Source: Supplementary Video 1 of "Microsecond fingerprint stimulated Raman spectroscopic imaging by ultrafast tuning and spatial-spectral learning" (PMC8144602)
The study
The authors build a fast label-free stimulated Raman scattering (SRS) microscope that records a vibrational spectrum at each pixel, pair it with a denoising neural network, and test it on cancer cells, mouse brain and bacteria.

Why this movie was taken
It is the raw, undenoised live-cell recording. Living Mia PaCa-2 cells (human pancreatic cancer line) carry no dye or fluorescent protein; no drug treatment is stated for this movie. Single panel, one Raman shift, 1650 cm-1, where protein (amide I) and lipid acyl chains (C=C) both contribute. Colour is false colour, taken here as dark for weak and yellow-white for strong signal. The paper says these cells contain lipid droplets. Each frame is a single acquisition without averaging, so pixel noise is expected. 96 frames, 1.8 s apart; printed clock 0.0 to 171.0 s. No scale bar; the text gives a 200 × 200 µm field for this type of acquisition but also a 200 nm pixel size, so the scale is uncertain.

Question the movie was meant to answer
At this acquisition speed, what can be seen of the distribution of the 1650 cm-1 signal in living cells, and does it change over about 3 min?

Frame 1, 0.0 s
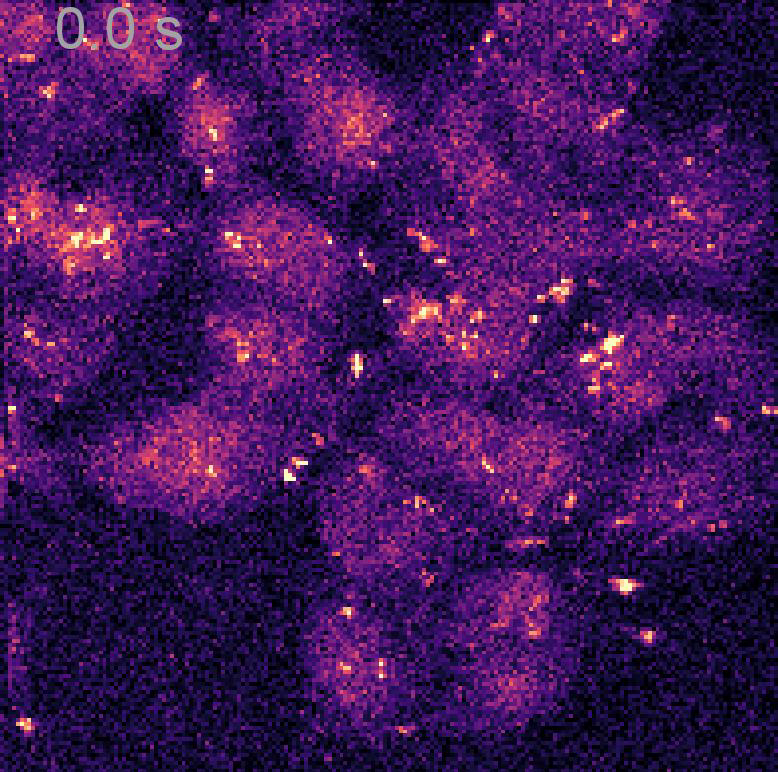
These are living Mia PaCa-2 pancreatic cancer cells, seen through their own chemical bonds. At 1650 cm-1, the protein backbone (amide I) and the C=C bonds of unsaturated acyl chains both contribute, so this single band cannot separate protein from lipid. Protein fills the cytoplasm and nucleus, while neutral lipid is packed into droplets. From other work, droplets form at the endoplasmic reticulum, store triglycerides and cholesteryl esters, and release fatty acids for membranes and energy; motors can carry them along microtubules. Three minutes is long enough to catch such transport or small shape changes, but probably too short for much net lipid synthesis or breakdown.

At the start, the cells sit in a loose, patchy group beside nearly signal-free medium. Each gives a broad, moderate signal, as expected from protein-rich cell bodies, although nuclei and many borders cannot be resolved above the single-acquisition noise. Compact, much stronger spots are probably lipid droplets or clusters of them. Their load differs between cells: some hold dense off-centre clusters, others only one or two spots. A few strong spots lie in the gaps, and could be droplets in thin cell extensions or material outside cells. One frame cannot show whether any of them move.

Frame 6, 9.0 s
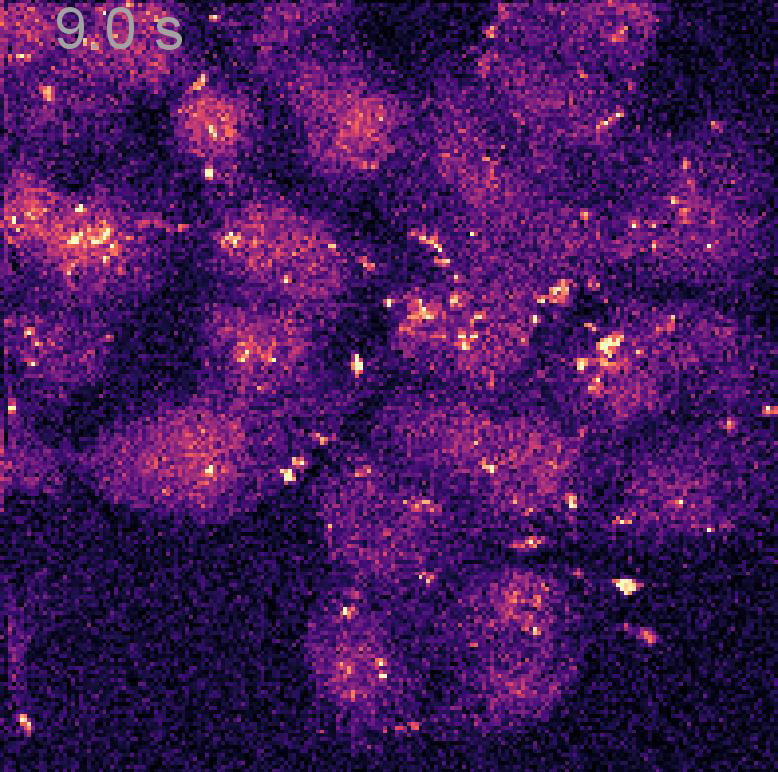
Over these nine seconds the cells hold their places, and most of their strong spots persist in the same neighbourhoods, so the probable lipid droplets are real, long-lived structures rather than single-frame noise. Within the dense cluster of the right-hand cell, the bright spots change their spacing slightly while the cluster stays together. That fits droplets jostling in crowded, probably cytoskeleton-restrained cytoplasm, with no clear long-range run along a microtubule. Small shifts in depth could also change which droplets are sampled.

The small rounded cell near the upper left gives a broader, stronger signal than at the start, building over several acquisitions. More of its protein-rich body has probably entered the focal plane, through a slight shape change or focus drift; net synthesis would be an unlikely explanation in nine seconds. The large cell bordering the open medium keeps its outline and its single strong spot, showing no detectable spreading or retraction.

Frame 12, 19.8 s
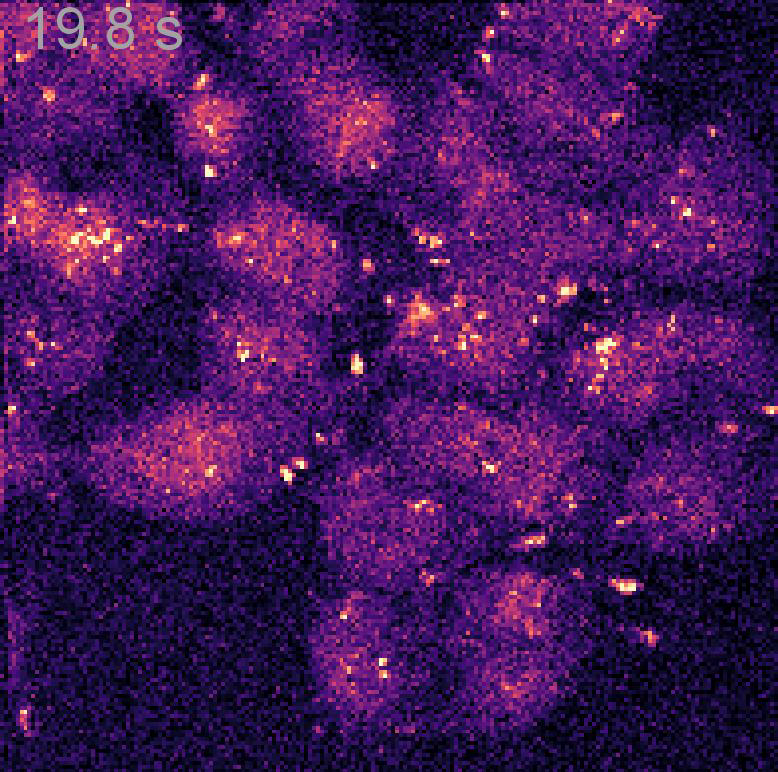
The cells stay put and their probable lipid droplets make only short, local movements. In the right-hand cell, the dense cluster loosens into a more drawn-out chain, with one strong spot at its top and smaller ones trailing beneath. The cluster as a whole does not travel, so crowded, cytoskeleton-restrained jostling still fits better than directed transport, although droplets shifting in depth could contribute.

The strong spots in the gaps are informative because they barely move. The close pair beside the large cell at the open medium keeps its position and spacing in every acquisition. Free micron-sized particles in medium would normally wander over ten seconds, so these are probably held in thin cell extensions or stuck to the substrate; this signal cannot say which.

The large cell's outline is unchanged, and its droplet only flickers. The small rounded cell's earlier brightening does not continue, which further argues against a steady gain of protein or lipid.

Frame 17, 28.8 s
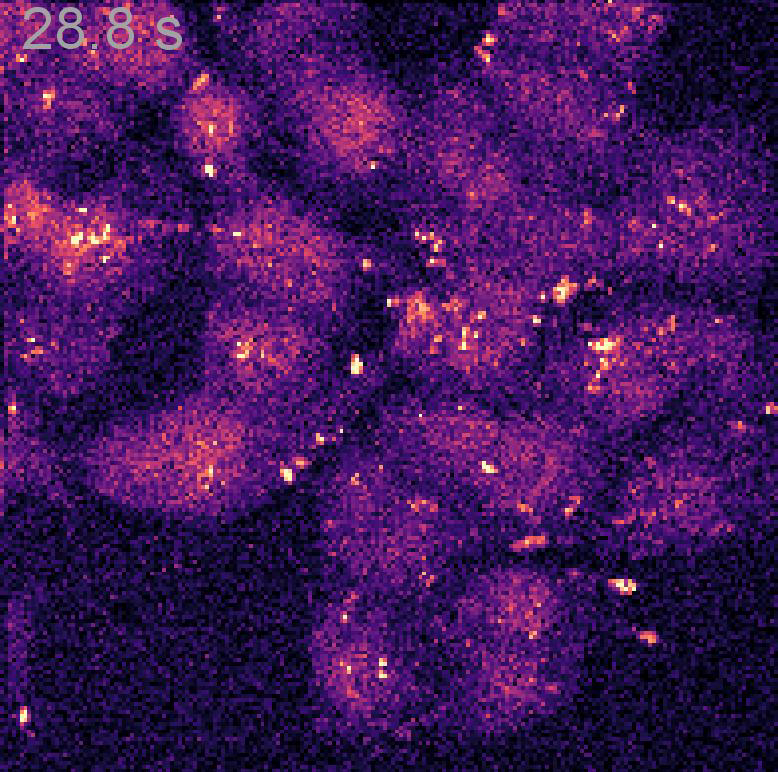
The cells remain anchored, and their probable lipid droplets mostly stay within the same neighbourhoods. In the right-hand cell, the loosened cluster keeps its strong upper spot and short trailing chain, so it is neither dispersing nor collapsing back. That supports confinement by crowded cytoplasm and cytoskeleton, with only small changes in spacing.

One weak spot near the far-right edge of the group may be an exception: it shifts outward slightly over several acquisitions while neighbouring strong spots hold still. Slow motor transport or drift of a loosely held particle could explain this, but the path is too short and faint to decide.

The gap spots beside the large cell still hold position and form a row. A faint beaded line also persists between the droplet-rich cell at the left and its neighbour. Together, these alignments make thin cell extensions or cell margins carrying small lipid-rich structures more likely, without excluding attached debris. The large cell shows no clear spreading or retraction.

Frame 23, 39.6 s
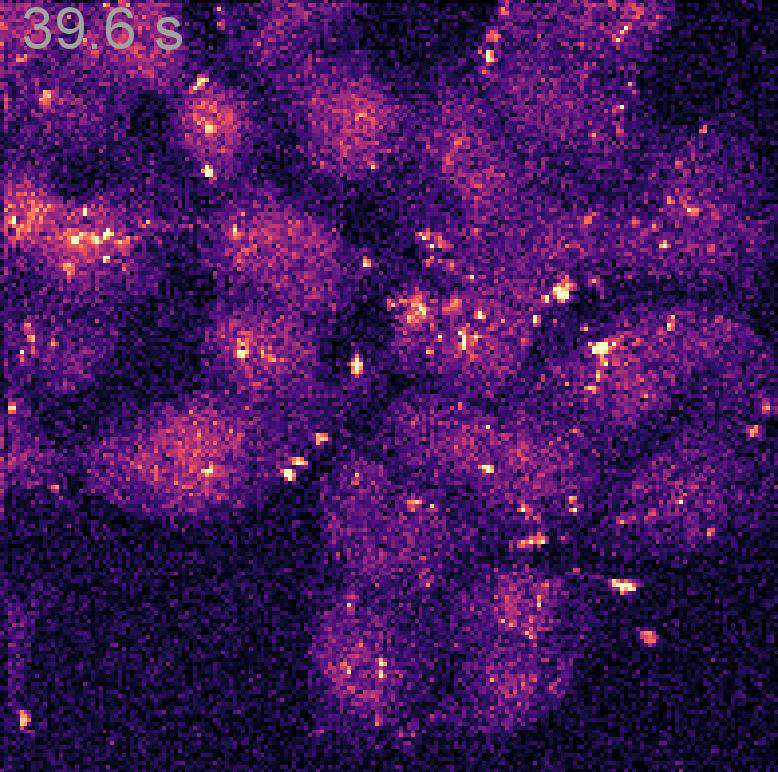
The cells keep their positions while their probable lipid droplets continue small, individual rearrangements. The clearest candidate for directed movement is the far-right spot noted earlier, which lies in the seam between two cells. It moves outward by roughly a tenth of a cell width within about 4 s, then holds its new place and becomes stronger. A quick step followed by a hold fits motor-driven cargo, since droplets in other cells alternate between runs and pauses (PMC3815211). Drift of a loosely held particle remains possible, and the strengthening may only mean that it moved into better focus.

In the cell at the left edge above the large cell, the droplets regroup over a short distance. A weak spot also appears beside the large cell's left end and persists through the last acquisitions. It probably entered the focal plane, since a droplet is unlikely to form and grow this quickly.

The right-hand cell's upper droplet and trailing chain stay together, and the gap spots remain fixed, again suggesting attachment. The outer bead of the beaded line fades, perhaps by leaving the focal plane. The large cell's margin shows no clear movement.

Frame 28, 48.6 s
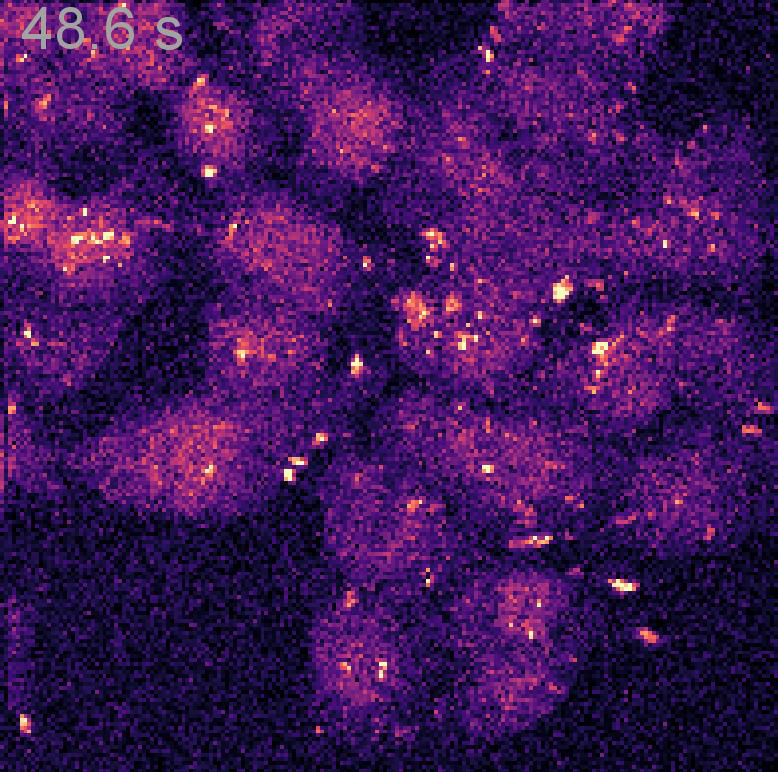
The cells stay anchored while their probable lipid droplets rearrange locally, and the best candidate for directed transport now stalls. The far-right spot stops stepping outward and stays near its last position, looking more stretched. Motor-driven cargo often pauses, so transport is not excluded, but without a continuing run the earlier drift is weaker evidence for it.

In the central group, a loose cluster above the droplet-rich cell draws into a more compact, stronger spot. Droplets may have moved closer together or come into better focus; one band cannot tell that from fusion. The right-hand cell's upper droplet holds, while its trailing chain becomes weaker and patchier. The weak spot beside the large cell's left end fades out, which supports passage through the focal plane over growth of a new droplet.

The gap spots beside the large cell keep their spacing, again suggesting attachment, and the cell's margin neither advances nor retracts detectably.

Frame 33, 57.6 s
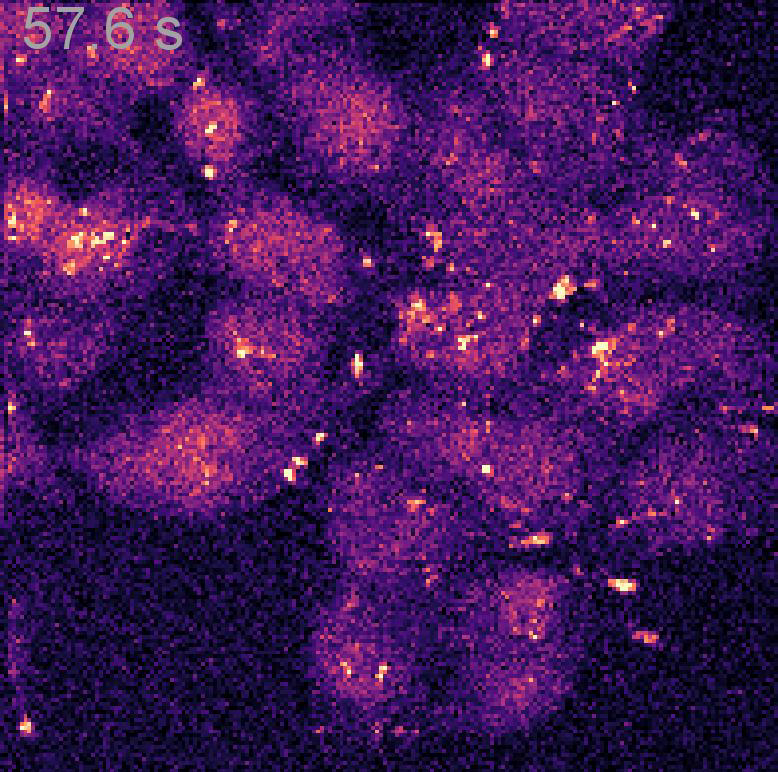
The cells stay anchored, and the probable lipid droplets reverse some of their recent rearrangements, as expected if they are jostling within limits rather than being steadily transported. The compact cluster above the central droplet-rich cell becomes narrower and more drawn out, with less strong signal. This makes lasting fusion less likely for its earlier tightening; reversible crowding or a change in depth fits better. In the right-hand cell, the trailing chain strengthens again beneath its persistent upper droplet, so its earlier fading was probably not lipid breakdown.

On the beaded line beside the left droplet-rich cell, a separate bead appears in the outer part, near the neighbouring cell, and shifts slightly back toward the cell the line comes from. It may be sliding along a lasting thin extension, or only entering focus. A similar thin streak becomes more distinct along the lower-right cell, but whether it is an extension is a guess.

The far-right spots make no clear further outward run. The gap spots hold their spacing, and the large cell's margin neither spreads nor retracts detectably.

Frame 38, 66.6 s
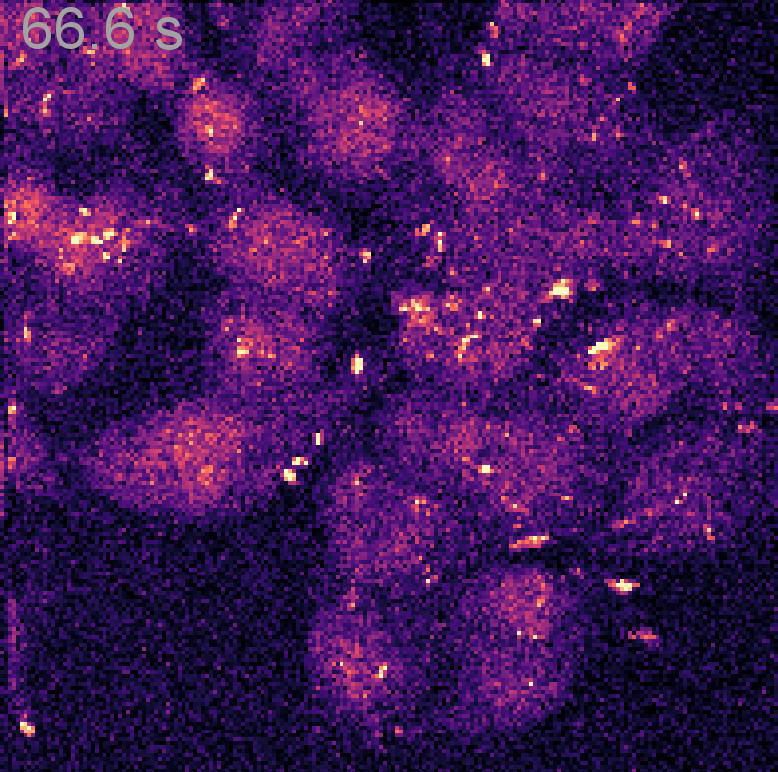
The cells stay anchored while their probable lipid droplets keep reshuffling over short distances. In the right-hand cell, the trailing chain thins out over successive acquisitions, and the strong signal gathers into one slanted, elongated spot at the top. Neighbouring droplets may have drawn together there while others left the focal plane. Because this chain has faded and returned before, fusion or lipid breakdown remains a weaker explanation.

The cluster above the central droplet-rich cell now opens into two spots. This supports the view that its earlier tightening was reversible crowding of separate droplets rather than fusion. In the lowest-left cell of the group, one of two neighbouring droplets fades while the other persists, so each droplet probably shifts in depth on its own; focus drift would tend to affect both.

The far-right spots weaken without a further outward run, adding no support for directed transport. The row beside the large cell keeps its spacing, as expected for attached structures, and the large cell's margin shows no detectable movement.

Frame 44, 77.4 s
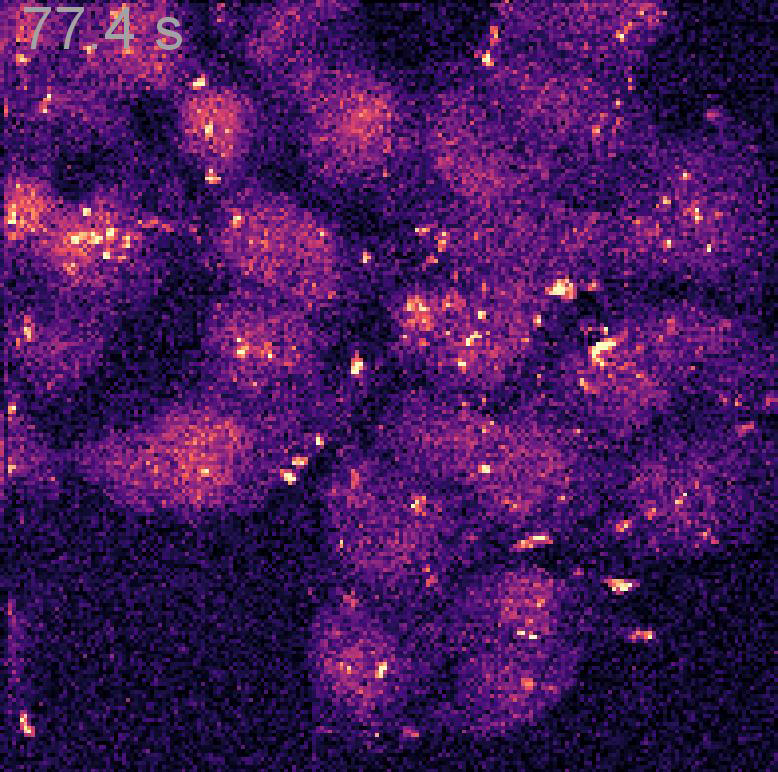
The cells stay anchored, and the signal-poor pockets beside some of them darken only slightly. Two rounded ones lie around the small rounded cell at the upper left, and another lies against the top of the right-hand cell. They have kept their places from the start, so they are lasting features rather than new openings. They contain little protein or lipid, so they could be watery vacuoles or medium-filled gaps between cells, and this band cannot tell these apart.

Beside its pocket, the right-hand cell's slanted spot becomes a hooked, branched group. This fits several droplets crowded together rather than one fused droplet. In the lowest-left cell, the persistent droplet of the pair strengthens while its faded neighbour stays dim, so the two probably shift in depth separately. The streak in the lower-right cell breaks into separate spots, so a continuous extension there is less certain.

The gap row and the large cell's margin hold still. The far-right spot in the seam rests slightly inward of its outermost position and makes no new run.

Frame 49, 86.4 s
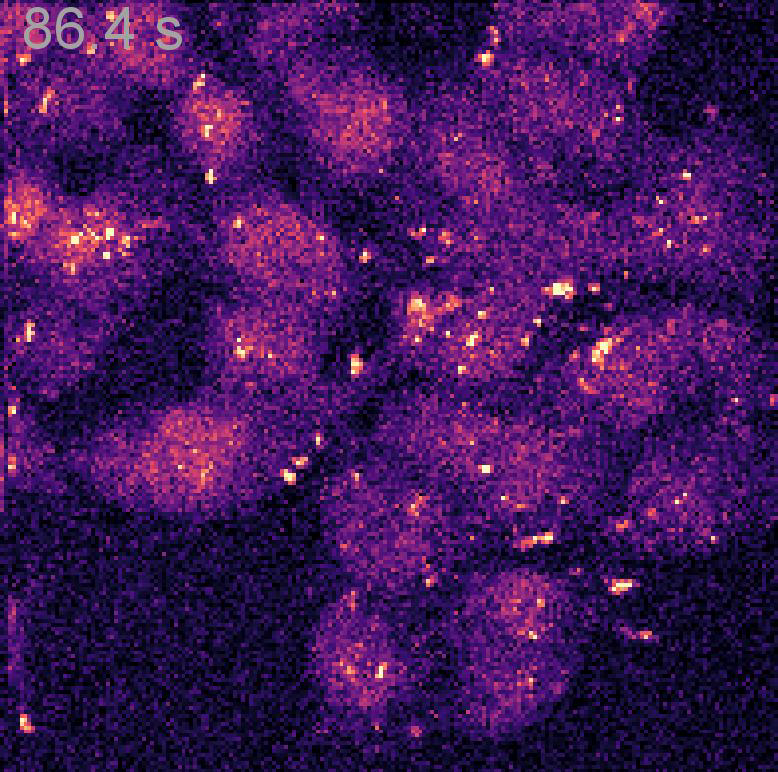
The cells stay anchored, and the far-right spot in the seam almost disappears. After holding near one place for most of a minute, it weakens over the last few acquisitions to barely above the noise. A spot in the cell above it stays sharp and another at the far edge strengthens, so a shared loss of focus would not explain this. The seam spot may have left the focal plane, or begun to move too faintly to follow.

The signal-poor pocket against the top of the right-hand cell persists with little change, as a lasting gap or vacuole would. Beside it, the hooked droplet group loses its side branch and becomes a shorter, slanted spot. Because this group has opened and closed before, its droplets are probably rearranging in depth and spacing rather than fusing. The cluster above the central droplet-rich cell now separates into about three spots, again arguing that its earlier tightening was crowding rather than lasting fusion.

The beaded line beside the left droplet-rich cell shortens as its outer bead fades. The gap row and the large cell's margin hold still, so local rearrangement occurs without detectable cell migration.

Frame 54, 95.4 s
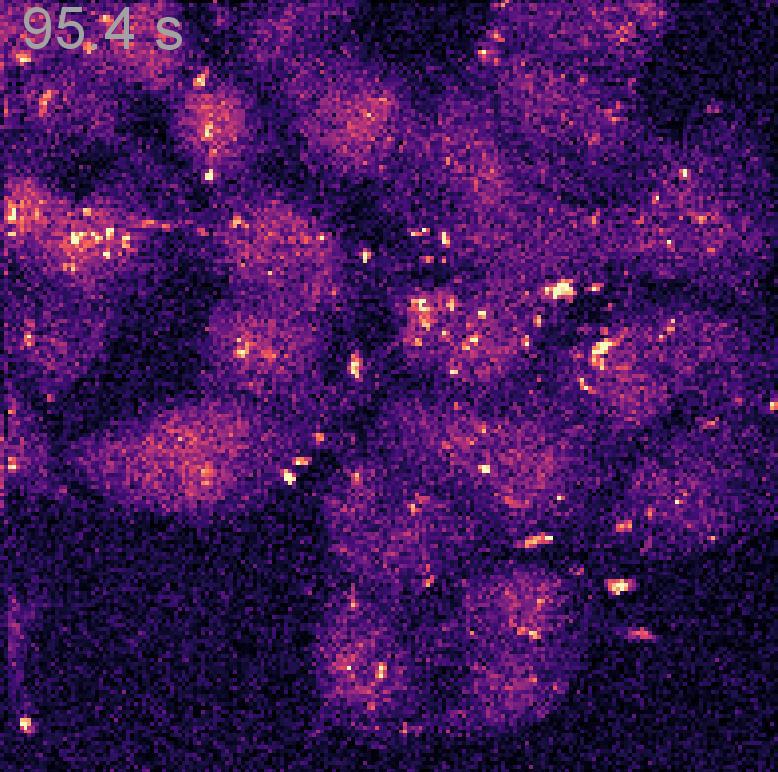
A particle in the far-right seam reverses direction. The spot that had almost faded becomes clear again about a quarter of a cell width farther inward, some 10 s after it was last distinct. Faint traces lie between the two places, so it is probably the same particle moving back, although another one entering focus is possible. Reversals along one path are typical of cargo carried by opposing kinesin and dynein motors (PMC10662051), but drift in the gap between the cells is not excluded.

The beaded line from the left droplet-rich cell also lengthens over successive acquisitions, and a separate bead appears close to the neighbouring cell. This is too quick for likely new growth and supports a lasting thin extension carrying small lipid-rich structures. The large cell's tapered left end strengthens slightly while its outer edge against the medium stays put. The streaks below the two lowest cells do not strengthen with them, so a single shift of the focal plane does not explain everything.

In the right-hand cell, the droplet group becomes hooked again, suggesting reversible changes in spacing or depth rather than fusion. The gap row remains fixed.

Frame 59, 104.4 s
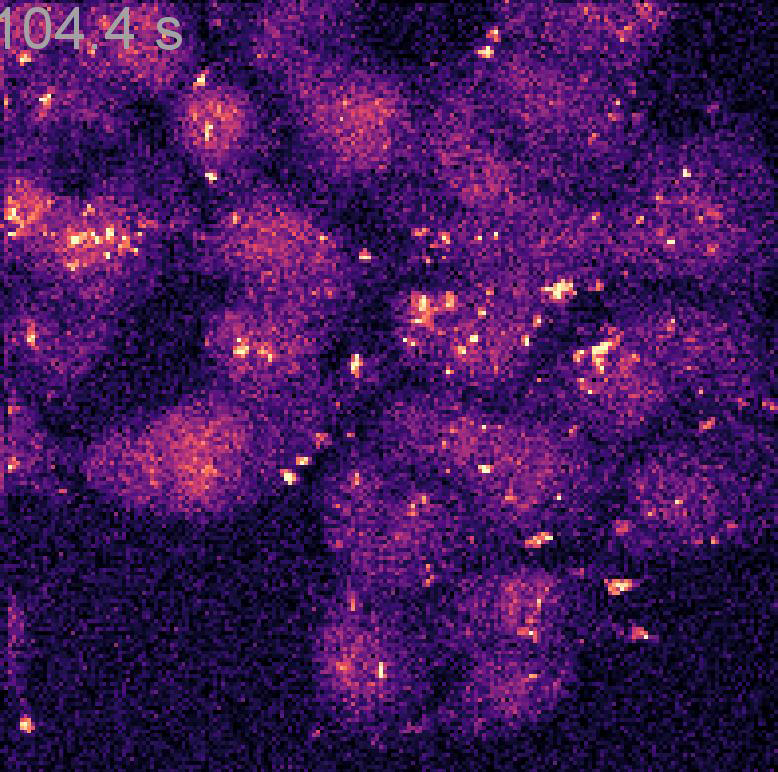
The cells stay anchored and the far-right particle pauses, holding its new inward place in the seam throughout these nine seconds. A halt after a quick displacement fits intermittent transport, though a particle caught in the narrow gap would look the same.

The beaded line from the left droplet-rich cell keeps its overall signal, and a separate bead still sits near the neighbouring cell. The large cell's tapered left end and the streaks below the two lowest cells weaken slightly, while the large cell's margin against the medium does not move. Because the beaded line does not fade with them, a change of focus alone is not a sufficient explanation.

Droplets still rearrange individually. In the right-hand cell, the lower arm of the hooked group strengthens and a separate spot appears deeper inside the cell, so its droplets again seem crowded but distinct. In the cell above the large cell, a second spot strengthens beside the persistent one, probably a neighbouring droplet entering focus. The outermost spot of the gap row weakens while the other two keep their strength and spacing, so these particles also change one by one.

